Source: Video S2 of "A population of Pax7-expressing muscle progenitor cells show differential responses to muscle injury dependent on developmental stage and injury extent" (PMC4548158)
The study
The authors use a transgenic zebrafish line to follow pax7a-expressing muscle progenitor cells in living larvae, in intact trunk muscle and after mechanical injury of a single myotome (muscle segment), at different larval ages.

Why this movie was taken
It is part of the baseline description of uninjured muscle; companion movies show other ages. The larva is 5 days post-fertilization, uninjured, embedded on its side in agarose. eGFP (shown in grey) is driven by the pax7a promoter. The transgene is also expressed in xanthophore pigment cells of the skin; the line carries pfe and mitfa mutations, and pfe reduces the number of these cells. Single panel: each frame is a Z-projection of a confocal stack (1 µm steps, from skin to neural tube), one stack every 30 min. The printed clock runs from 0.0 to 7.5 h. Left is anterior, top is dorsal. No scale bar is visible.

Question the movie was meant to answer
In uninjured muscle at this age, where are the GFP-positive cells, and what do their position, shape and number do over several hours?

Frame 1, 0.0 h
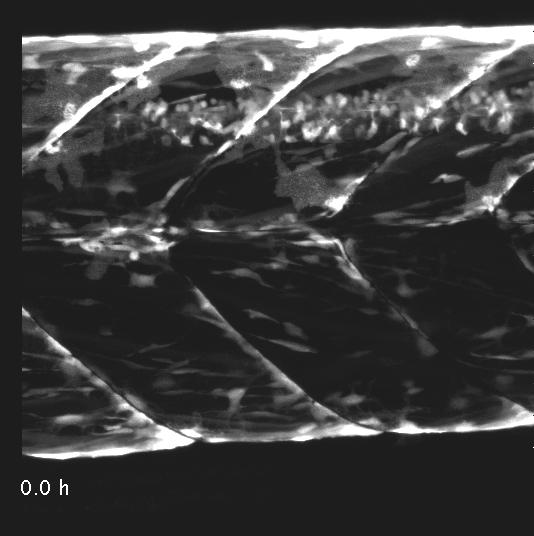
The pax7a reporter marks the reserve cells of growing trunk muscle. Each chevron-shaped myotome is packed with long fibres anchored at its ends to the myosepta, the connective-tissue sheets between segments. In zebrafish, Pax7-expressing progenitors derive largely from the dermomyotome-like external cell layer; they divide, and some differentiate and fuse to add or enlarge fibres. This movie asks how settled they are when nothing is damaged.

At 5 days, GFP-positive cells concentrate along the vertical myosepta, the horizontal myoseptum and the dorsal and ventral myotome edges, which are known growth zones. Fewer lie scattered among the fibres of the ventral myotome, mostly as slender spindles stretched along the fibre direction, probably squeezed between fibres; a few are broader, with short processes. Fibres themselves are mostly dark, as expected if differentiated muscle has shut pax7a off. Faint elongated signal near the dorsal and ventral edges may be GFP inherited by young fibres.

Not every labelled cell is myogenic. The dorsal band of small rounded cells, some with processes, is probably the dorsal neural tube, and the broad, grainy, lobed patches are probably xanthophores. Because the projection collapses depth, a skin cell can appear to lie within muscle. Motility and division cannot be judged yet.

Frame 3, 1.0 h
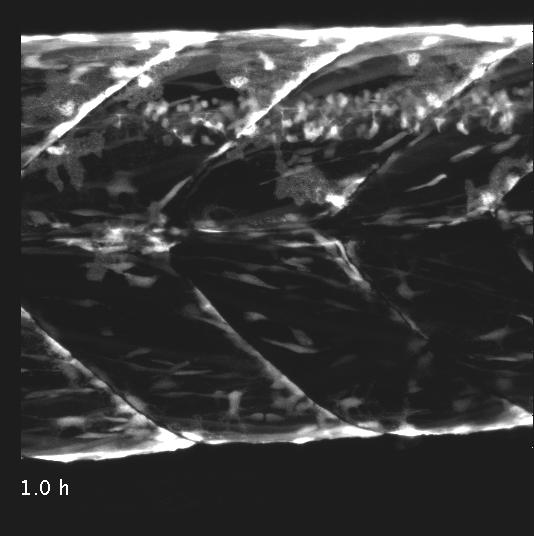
Progenitors probably divide in this undamaged muscle. Just inside the ventral edge of a myotome, a single elongated cell at 0.5 h has become two short cells by 1.0 h, lying end to end with a narrow dark gap between them. Without a nuclear marker, two cells meeting can't be fully excluded, but the equal pair in the same place favours cytokinesis. The daughters are aligned with the fibres, perhaps because the space between fibres constrains the division. At the ventral tip of a more posterior myoseptum, a broad, dimmer cell at 0.5 h is likewise replaced by two similar bodies at 1.0 h, probably another division, though it could be two overlapping cells parting. This would fit slow growth at the myotome edges.

Most other progenitors remain in place but remodel their shape, so they are active without travelling far. A compact cell in the dorsal myotome stretches into a long spindle along the fibres, and a branched cell near the ventral edge narrows into a column. Actin-driven extension and retraction probably underlies this. A bright round cell below the horizontal myoseptum is no longer distinct; its fate is unclear. Cells along the myosepta show no obvious exodus.

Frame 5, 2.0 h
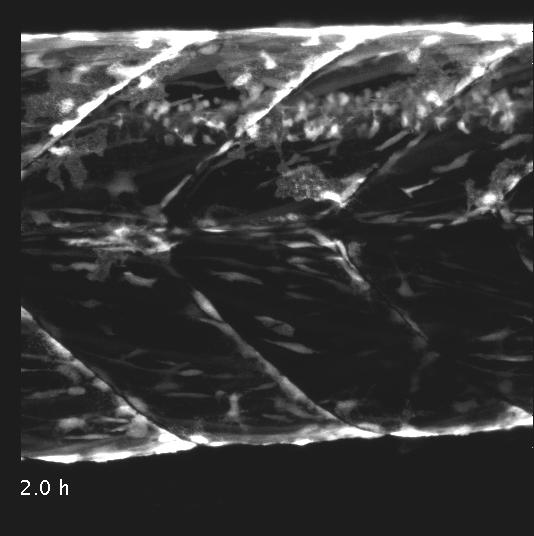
Progenitors among the fibres are moving short distances along the fibre axis, so they are not fixed in place even without damage. In the ventral myotome, two cells that were separate at 1.0 h close the gap stepwise and by 2.0 h lie side by side with only a thin dark boundary between them. They have met rather than divided, though overlap at different depths could mimic contact. This is a caution for the division call: the earlier pair rests on a single parent cell having been seen first. That pair is now less distinct.

Others reshape where they sit. The dorsal spindle develops a forked anterior end, probably from protrusions probing between fibres, while a thin ventral cell shortens into a compact oval. One cell beside an anterior myoseptum looks rounded, possibly before mitosis, but no division is visible.

Cells on the myosepta stay attached and mostly stretch along them, suggesting that the matrix there retains them. The grainy lobed patches hold their outlines, supporting xanthophore identity.

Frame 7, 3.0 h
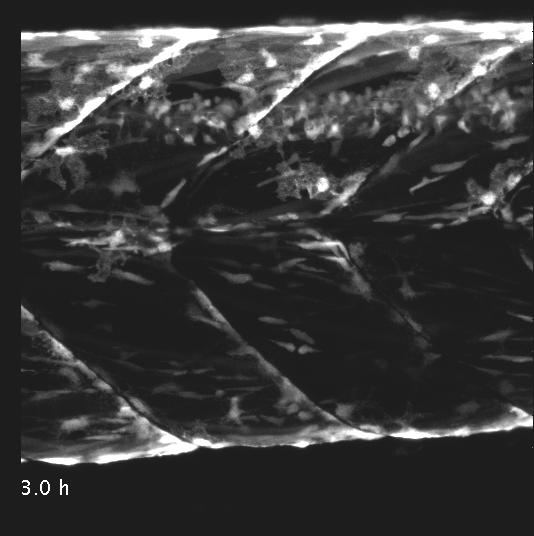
Several progenitors are dividing in this uninjured muscle, so the pool is proliferating as well as reshaping. The clearest case is in the ventral myotome. A spindle beside the touching pair rounds into a bright sphere by 2.5 h, as cells do when mitosis stiffens the cortex, and by 3.0 h two small daughters lie end to end along the fibre axis. The thin cell that had shortened into an oval in the next myotome anteriorly becomes two equal blocks by 2.5 h, which are drawing out into spindles by 3.0 h. A dorsal spindle just below the neural tube likewise becomes two compact cells.

On a ventral myoseptum, an elongated cell becomes two rounded halves by 2.5 h, and by 3.0 h the bright halves are gone, probably because the daughters flattened back along the matrix. These septum cells are therefore not simply quiescent. Just above the ventral edge, an oval cell giving way to a small cluster is probably another division.

The touching pair has separated again, so contact was brief and gives no evidence of fusion.

I said the grainy patches hold their outlines; one above the horizontal myoseptum now has a notched edge, while a bright body beside it rounds up, perhaps a xanthophore reshaping.

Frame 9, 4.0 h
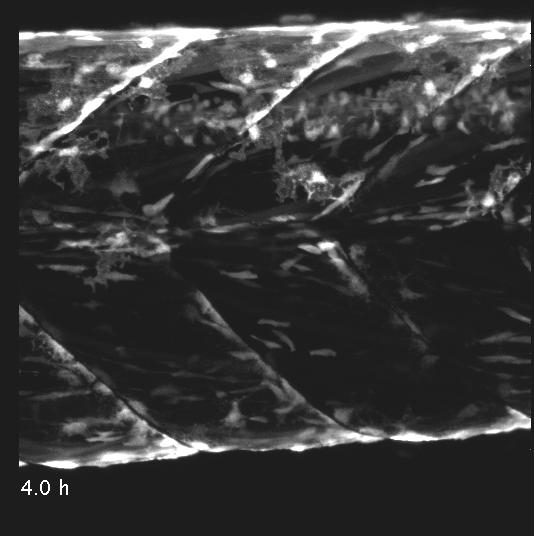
The progenitors that divided are now leaving mitosis and returning to life among the fibres, while another divides. On the posterior part of the horizontal myoseptum, a thick spindle at 3.0 h becomes two rounded bodies touching end to end by 3.5 h, and at 4.0 h a clear gap separates them, so the horizontal septum also makes new cells.

In the ventral myotome, the two sister cells move apart along the fibre axis: the posterior one extends a thin leading process by 3.5 h, then shortens into a compact spindle by 4.0 h, while the anterior one shifts anteriorly. Their centres are now more than two cell lengths apart. They probably crawl through the narrow spaces between fibres, so division also spreads the pool. The dorsal pair below the neural tube becomes slender again, and the cluster near the ventral edge resolves into elongated, branched cells, which supports the earlier division calls.

Rounding alone does not prove division: a dorsal spindle balls up by 3.5 h and is still apparently one cell at 4.0 h. Where a septum meets the horizontal myoseptum, long processes give way to two compact bright bodies, either a division or two cells retracting.

Probable xanthophores become lacier, with holes and fine processes; the bright body I noted merges with its patch, so it is probably that cell's body.

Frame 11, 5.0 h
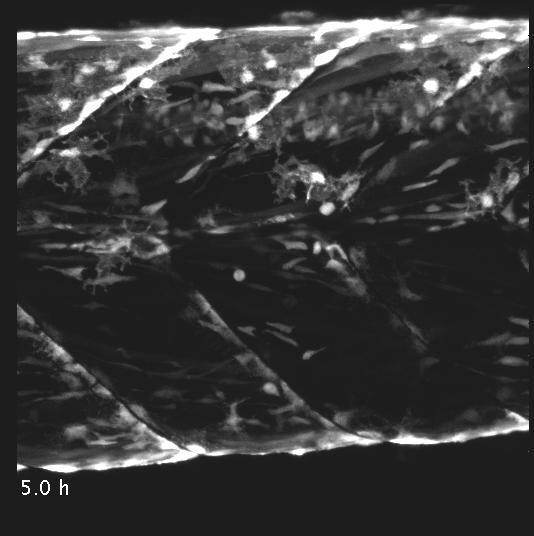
Progenitors keep dividing without injury, at septa and at the myotome edge. In the strongly labelled ventral edge of the most anterior myotome, a thick bright cell at 4.0 h becomes two rounded cells side by side at 4.5 h, which flatten and draw apart along the edge by 5.0 h. Where the septum meets the horizontal myoseptum, one of the compact bright bodies splits at 4.5 h; by 5.0 h a narrow block stands clear of a partner that is arched along the septum, so this is probably a division rather than simple retraction.

Three more progenitors round up together, probably entering mitosis. Below the horizontal myoseptum, a spindle at 4.5 h is a smooth sphere by 5.0 h. At the ventral end of a dorsal myoseptum, part of a long labelled strip gathers into a bright sphere while the rest of the strip stays spread on the septum. A third rounds beside a ventral myoseptum. Their smooth, intact outlines favour mitosis over fragmentation, but no daughters are visible yet.

The ventral sisters keep moving. The anterior one travels steadily anteriorly toward the myoseptum, while the posterior one edges back anteriorly with a thin tail behind it, so separation is not sustained one-way travel. A close dorsal pair lengthens and draws apart.

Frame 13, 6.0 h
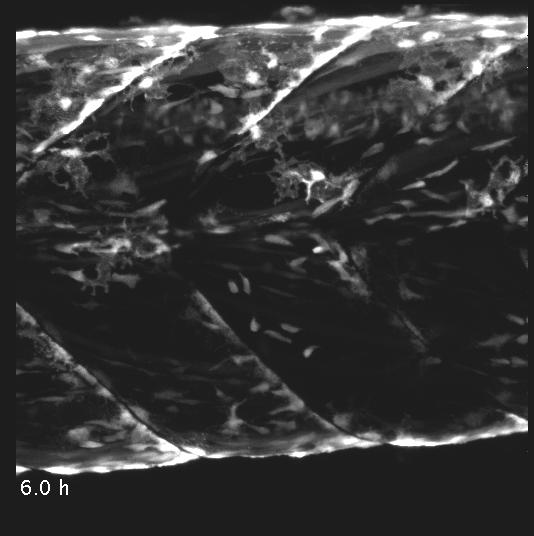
Two of the three rounded progenitors have now produced pairs, confirming that undamaged muscle is still making new progenitors. Below the horizontal myoseptum, the sphere has become two equal cells by 5.5 h. They still lie close together at 6.0 h, separated along the fibre axis but each elongated across it, so daughters need not realign with the fibres immediately. The cell beside the ventral myoseptum also becomes two small round bodies by 5.5 h, which spread and blend into neighbouring signal by 6.0 h. A third pair forms from an oval cell in the posterior ventral myotome, and its halves draw apart along the fibres. Beside it, two more spindles at the border of the view round up by 5.5 h; by 6.0 h one has become a short spindle with a second piece just behind it, probably another division.

The sphere at the dorsal myoseptum instead flattens and stretches along the septum with no distinct second daughter, so my mitosis reading there remains unproven; it may simply have detached and re-spread.

The anterior ventral sister rounds, shifts back posteriorly, then regrows a short process. Its travel therefore looks like local, reversible exploration. Another dorsal spindle shortens and shifts dorsally along its septum.

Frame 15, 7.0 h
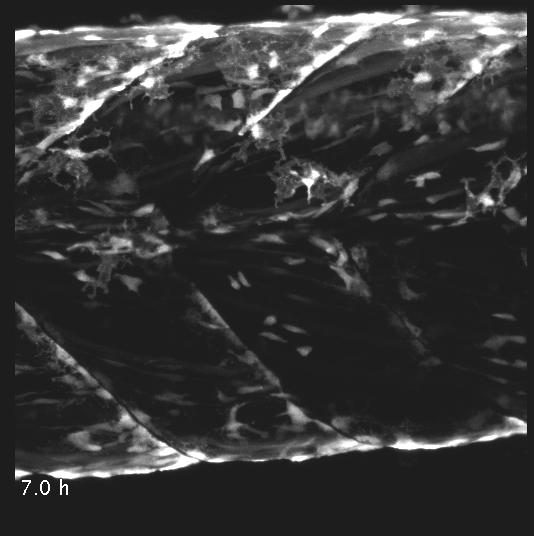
Progenitors in the undamaged muscle spend this hour mainly exploring and reshaping, with no clear new division. In the ventral myotome, the anterior sister that had moved back and forth first stretches obliquely, then travels posteriorly and draws up into a compact, rounded body near two neighbouring progenitors. It probably protrudes and then retracts its rear, although early mitotic rounding remains possible. The two daughters below the horizontal myoseptum are still narrow and side by side across the fibre axis more than an hour after division, so they are slow to separate.

In the posterior dorsal myotome, two separate spindles converge and form one branched outline by 7.0 h. Contact or overlap in depth is likelier than fusion, since the earlier touching pair separated again.

On a ventral myoseptum, a broad cell gathers into a compact wedge with a thin arched process, opening a gap in the labelled row while staying on the septum. Attachment there evidently permits remodelling. Two block-shaped bodies near a dorsal septum are not a new pair: they were already separate cells at 6.0 h, and each shortens and turns across the fibres by 7.0 h.

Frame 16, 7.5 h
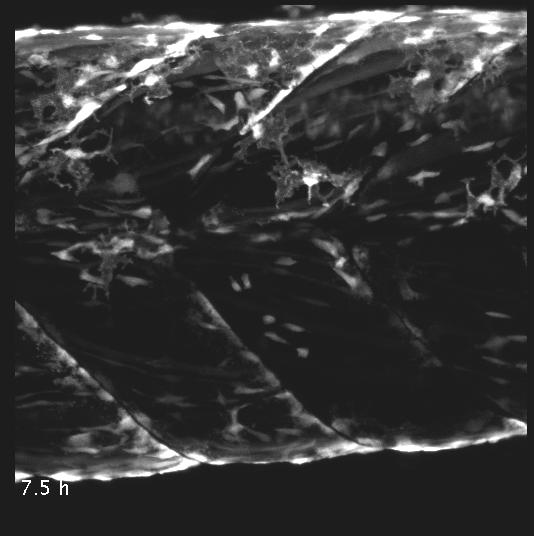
Progenitors end the movie still reshaping rather than leaving the undamaged muscle. The wedge on the ventral myoseptum loses its arched process and flattens back along the septum, so its gathering was reversible. Below the horizontal myoseptum, a broad cell in the anterior ventral myotome stretches into a spindle along the fibres, and a dorsal wedge lengthens into an oblique rod, probably by cytoskeletal remodelling in narrow spaces.

The compact ventral cell stays round without daughters, leaving mitosis unproven. The sisters below the horizontal myoseptum remain side by side across the fibre axis, two hours after they were first seen as a pair. Near the anterior ventral edge, a curved outline resolves into a block and a thin strip; these were already two neighbouring cells at 5.0 to 5.5 h, so they had overlapped and are now distinct again, not divided. The two dorsal blocks taper, still as separate cells. The converged posterior dorsal spindles remain one branched outline, too briefly to show fusion.

Over 7.5 h, then, the reserve pool stays near septa and fibres, with repeated divisions up to about 6 h, none newly seen in the last 1.5 h, and mostly local movement.

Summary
The pax7a reporter marks progenitors that probably supply cells for growth of the larval trunk muscle. At 0.0 h they line the vertical myosepta, the horizontal myoseptum and the dorsal and ventral myotome edges, with fewer spindles among the mostly dark fibres. They probably crawl and reshape by actin-driven protrusion, constrained by the fibres and retained by septal matrix.

By 1.0 h one cell near the ventral edge had probably divided. Between 2.0 and 3.0 h a ventral spindle rounded and gave two cells, which separated along the fibre axis by 4.0 h, while others divided in the neighbouring myotome, below the neural tube and on a septum. Divisions followed on the horizontal myoseptum (3.5 h) and in the ventral edge (4.5 h). A sphere below the horizontal myoseptum (5.0 h) became a pair by 5.5 h, which stayed side by side to 7.5 h. Other rounding, stretching and travel reversed without division, and a pair touching at 2.0 h had parted by 3.0 h. The probable xanthophores became lacy. Fusion was not shown.

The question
The movie answers this partly. Position is clear: progenitors stay concentrated at myosepta and myotome edges, with a minority among the fibres (0.0 to 7.5 h). Shape is also clear: cells between fibres are mostly slender and aligned with them, but switch between spindle, branched and rounded forms, moving locally and often reversibly (2.0, 4.0, 7.5 h). Number is only partly answered. At least ten cells become pairs between 0.5 and 6.0 h, and up to fourteen if the less certain ones count, in the fibres, on septa and at the edge; no new pair appears from 6.5 to 7.5 h. No labelled muscle cell is seen to fragment, in line with clonal tracing that found no precursor death in uninjured larvae (PMC9399818). Total change still cannot be counted, because cells overlap in projection, bright edges hide individuals, depth may drift, and GFP lacks a nuclear marker and includes xanthophores and neural tube. One larva gives no division rate.

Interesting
1. Daughters separate differently. The ventral pair moved more than two cell lengths apart within about an hour, and its anterior member then turned back, whereas the pair below the horizontal myoseptum kept the same close spacing for two hours. Local confinement or adhesion could set spacing, and perhaps fate. The contrast is fairly certain, its meaning is not. Nuclear and membrane reporters, with tracking to Myogenin expression, would test it.

2. Spindles appear more numerous in the posterior dorsal myotome between 0.0 and 6.0 h. One division there by 3.0 h and one on the adjoining horizontal myoseptum by 3.5 h explain part of this; arrival from septa could add more. Confidence is low, because by 7.5 h the neural tube signal loses about three quarters while dorsal fibre signal loses only about a quarter, suggesting that the deepest planes slipped from view as well as some bleaching. Photoconverting septum cells and counting in full 3D stacks would separate these.

3. Probable xanthophores change from solid patches to fenestrated, branched cells, starting at about 2.5 to 3.0 h; one patch keeps almost the same area while its outline becomes far more convoluted. In the companion uninjured movies, a 7-day patch stays largely solid for the first 7.5 h and 3-day arms only thin gradually, so this is not an inevitable effect of long imaging. The cause could be pigment-cell physiology, the pfe background, or stress from anaesthesia or light in this larva. Compare pfe and wild-type siblings, vary light dose, and use a xanthophore-specific reporter.

